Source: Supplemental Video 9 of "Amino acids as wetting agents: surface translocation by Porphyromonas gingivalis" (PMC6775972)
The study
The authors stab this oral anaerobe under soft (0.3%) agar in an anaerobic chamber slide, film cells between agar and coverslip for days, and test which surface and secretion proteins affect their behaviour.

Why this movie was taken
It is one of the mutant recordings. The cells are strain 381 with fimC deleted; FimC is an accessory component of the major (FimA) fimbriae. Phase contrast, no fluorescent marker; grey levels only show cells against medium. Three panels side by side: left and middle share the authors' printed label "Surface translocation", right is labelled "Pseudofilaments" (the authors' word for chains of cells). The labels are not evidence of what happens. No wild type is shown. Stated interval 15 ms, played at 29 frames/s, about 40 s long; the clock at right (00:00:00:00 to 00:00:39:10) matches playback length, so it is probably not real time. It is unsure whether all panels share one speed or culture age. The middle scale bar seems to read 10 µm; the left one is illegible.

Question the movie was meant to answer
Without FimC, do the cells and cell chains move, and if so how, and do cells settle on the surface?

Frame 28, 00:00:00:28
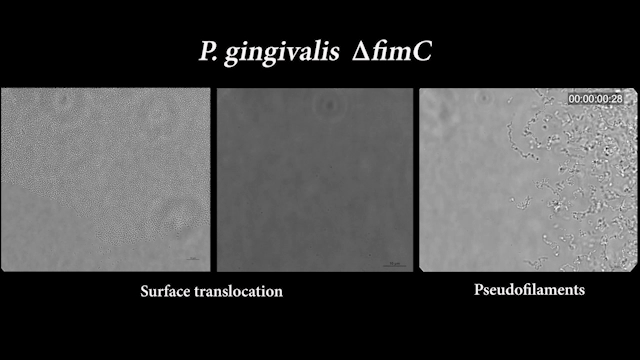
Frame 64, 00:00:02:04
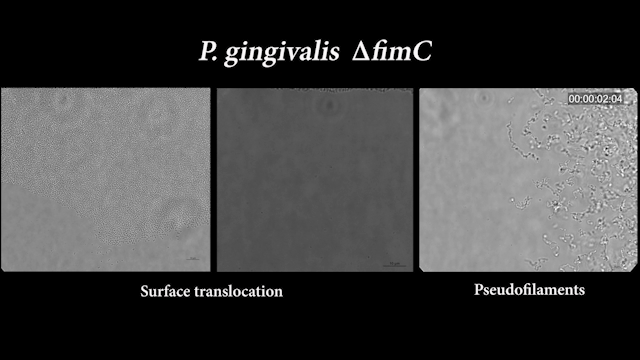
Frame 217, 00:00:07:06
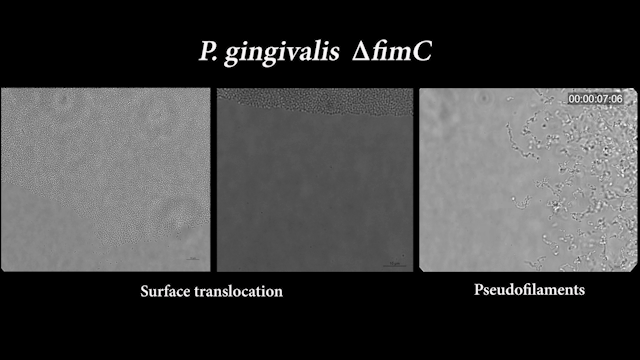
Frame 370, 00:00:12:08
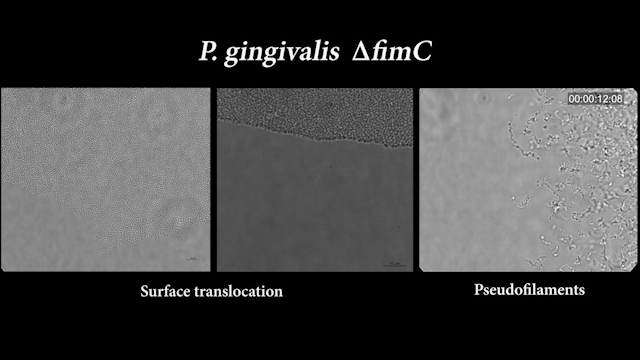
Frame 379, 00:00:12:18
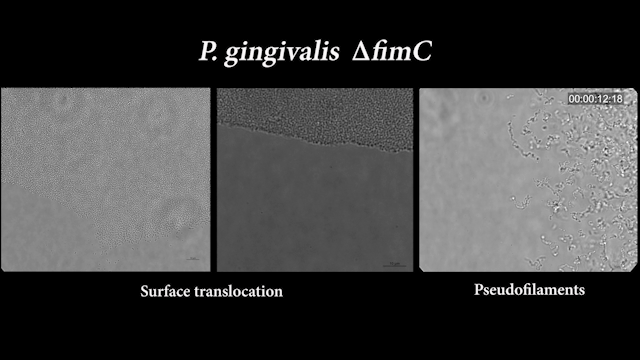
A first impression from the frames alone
The sheet edge stays sharp although loose cells in the same field wander faster than the front advances. Frames: loose cells or particles in the middle field shift several micrometres between successive images early on, while the front gains only about 0.6 µm per image (if the bar is 10 µm). Both use the same images, so the comparison holds whatever the true interval is. If edge cells were equally free, they should outrun the front and blur it into a halo of singles. The front instead stays nearly continuous to the end and no cell is seen leaving. Inference: something holds cells in the crowd without FimC. Candidates are residual FimA or Mfa1 fimbriae, secreted polymer or vesicles pulling cells together, the rim of a liquid film, or agar pressed to glass so that the ground ahead is closed until the sheet lifts it. The last option conflicts with the loose cells seen ahead early on, unless the gap changed. This confinement is not explained by the background.

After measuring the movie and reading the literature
Mutant cell sheet advances as one sharp-edged block
In the single recording available, gum bacteria lacking the protein FimC advance as a smooth-edged sheet whose inside moves at nearly the speed of its edge, with no cell clearly seen leaving it; why the edge holds is untested, and the 'loose cells' ahead are a few distant specks, most too faint to call cells.

The causal question cannot be settled from this movie: interval, focal plane, liquid and adhesion are all unmeasured, and there is one ΔfimC panel with this edge.

The first reader saw a front that stays sharp and loose cells that wander faster than it. The sharp front is real. In 70 images the edge is about 1.3 µm wide after removing its tilt, while it gains 0.66 µm per image. No clear detached cell was found: of 73 moving-spot detections, six lie within 12 px of the edge, all at or below the dimmest 5% or so of sheet cells. Synthetic spots of typical cell contrast passed 300 of 300, under a somewhat looser rule. Dim cells and short excursions remain possible.

The comparison with loose cells is weak. Many specks are fixed dirt. Of six moving chains, three step clearly faster than the front, two at about its speed and one slower. One fast chain is as contrasty as a cell, which favours the reader, but rests on three one-image steps; the best-followed cell-like speck is the slow one. All are at least 28 µm from the edge after contact, so they say little about how free edge cells should be.

A measurement the reader lacked is more informative. The sheet's interior moves at nearly the front's speed, falling about 15% over 43 µm late in the movie, with a similar dip in the deepest, least sampled bin earlier. The front therefore advances with its material. Texture persists less at the edge than deeper in, so cells do shuffle there. My leading reading, about even odds, is a crowded layer pushed through the gap between agar and glass and bounded by that gap or a liquid rim. Pushing, gap and film are inferred; adhesion or orderly active migration are not excluded.

Wild-type movies look different: all three testable ones show cells or chains ahead of the crowd. But ages are unmatched, width measures differ, and the same mutant's right panel is diffuse, so stage may matter more than FimC.

The paper reports the advance as swarming- or twitching-like, and I found no edge or velocity measurement in what I read. Its passive W83 expansion is the nearest description, and surface-tension-restricted colonies are known in Bacillus. What remains new is modest: a quantified sharp edge and near-block motion in one mutant panel. The 15 ms caption cannot apply; 5 min or 1 min would give 8 or 40 µm/h.

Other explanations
1. Cell-to-cell holding (residual FimA or Mfa1 fimbriae, polymer, vesicles), about 20%. For: smooth rim, common motion. Against: no tethers or tongues noticed; wild type, expected to be at least as adhesive, has a loose front. Untested.
2. Active collective migration keeping ranks (authors' 'social twitching or swarming'), about 20%. For: source text; shuffling at the edge. Against: nearly uniform velocity, no outrunners. Not separable from pushing here. Speed gives no verdict: 0.66 µm/image is about 8 µm/h at 5 min or 40 µm/h at 1 min; 15 ms would mean 44 µm/s, not credible. Wild type is roughly 12 µm/h if Video 2 spans 36 h (uncertain).
3. Stage or sample drift, about 5%. Against: one tracked speck kept y = 136 +/- 1 px in 19 detections while the front gained nearly 30 px, provided that speck is in the sample plane.
4. Other or mixed, about 5%.
Separately: most moving specks are vesicles, debris or out-of-plane particles rather than cells, about 60%; at least two chains have cell-like contrast.

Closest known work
Nearest, PMC6775972 (opened): reports this very advance and describes passive W83 expansion. Left as new: measured edge width, near-equal edge and interior speed, absence of a clear halo in the one ΔfimC panel.
PMC4616241 (passages opened): Bacillus subtilis colony expansion restricted by water surface tension. Same: cells held by a liquid rim. Differs: flagellated organism, open agar surface, surfactant actually tested.
PMC7847538 (passages opened): P. gingivalis vesicles and hydration zone; a possible source of specks; no ΔfimC edge measurement in the passages returned.
PMC6411370 (not opened, abstract): E. coli colony expansion by mechanical force of growth; different organism and geometry.
PMC4613199 (not opened, abstract): film flow in B. subtilis swarms.

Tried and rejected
Fixed specks rejected as dirt. First front detector failed at the scale bar, replaced. First wild-type width script crashed, redone; two of its six usable time points repeat earlier images, leaving four. Late speck search after the field shift, low in the field, found none. Outward drift of specks, mean +1.19 +/- 0.58 px/image, about 2 s.e.m. and hand-linked, not claimed. Single-pair texture matching noisy, replaced by pooled correlation. An earlier draft misstated the six near-edge spots and omitted the 1.33 px bin; both corrected. Searches on confined bacterial fronts gave no close match.

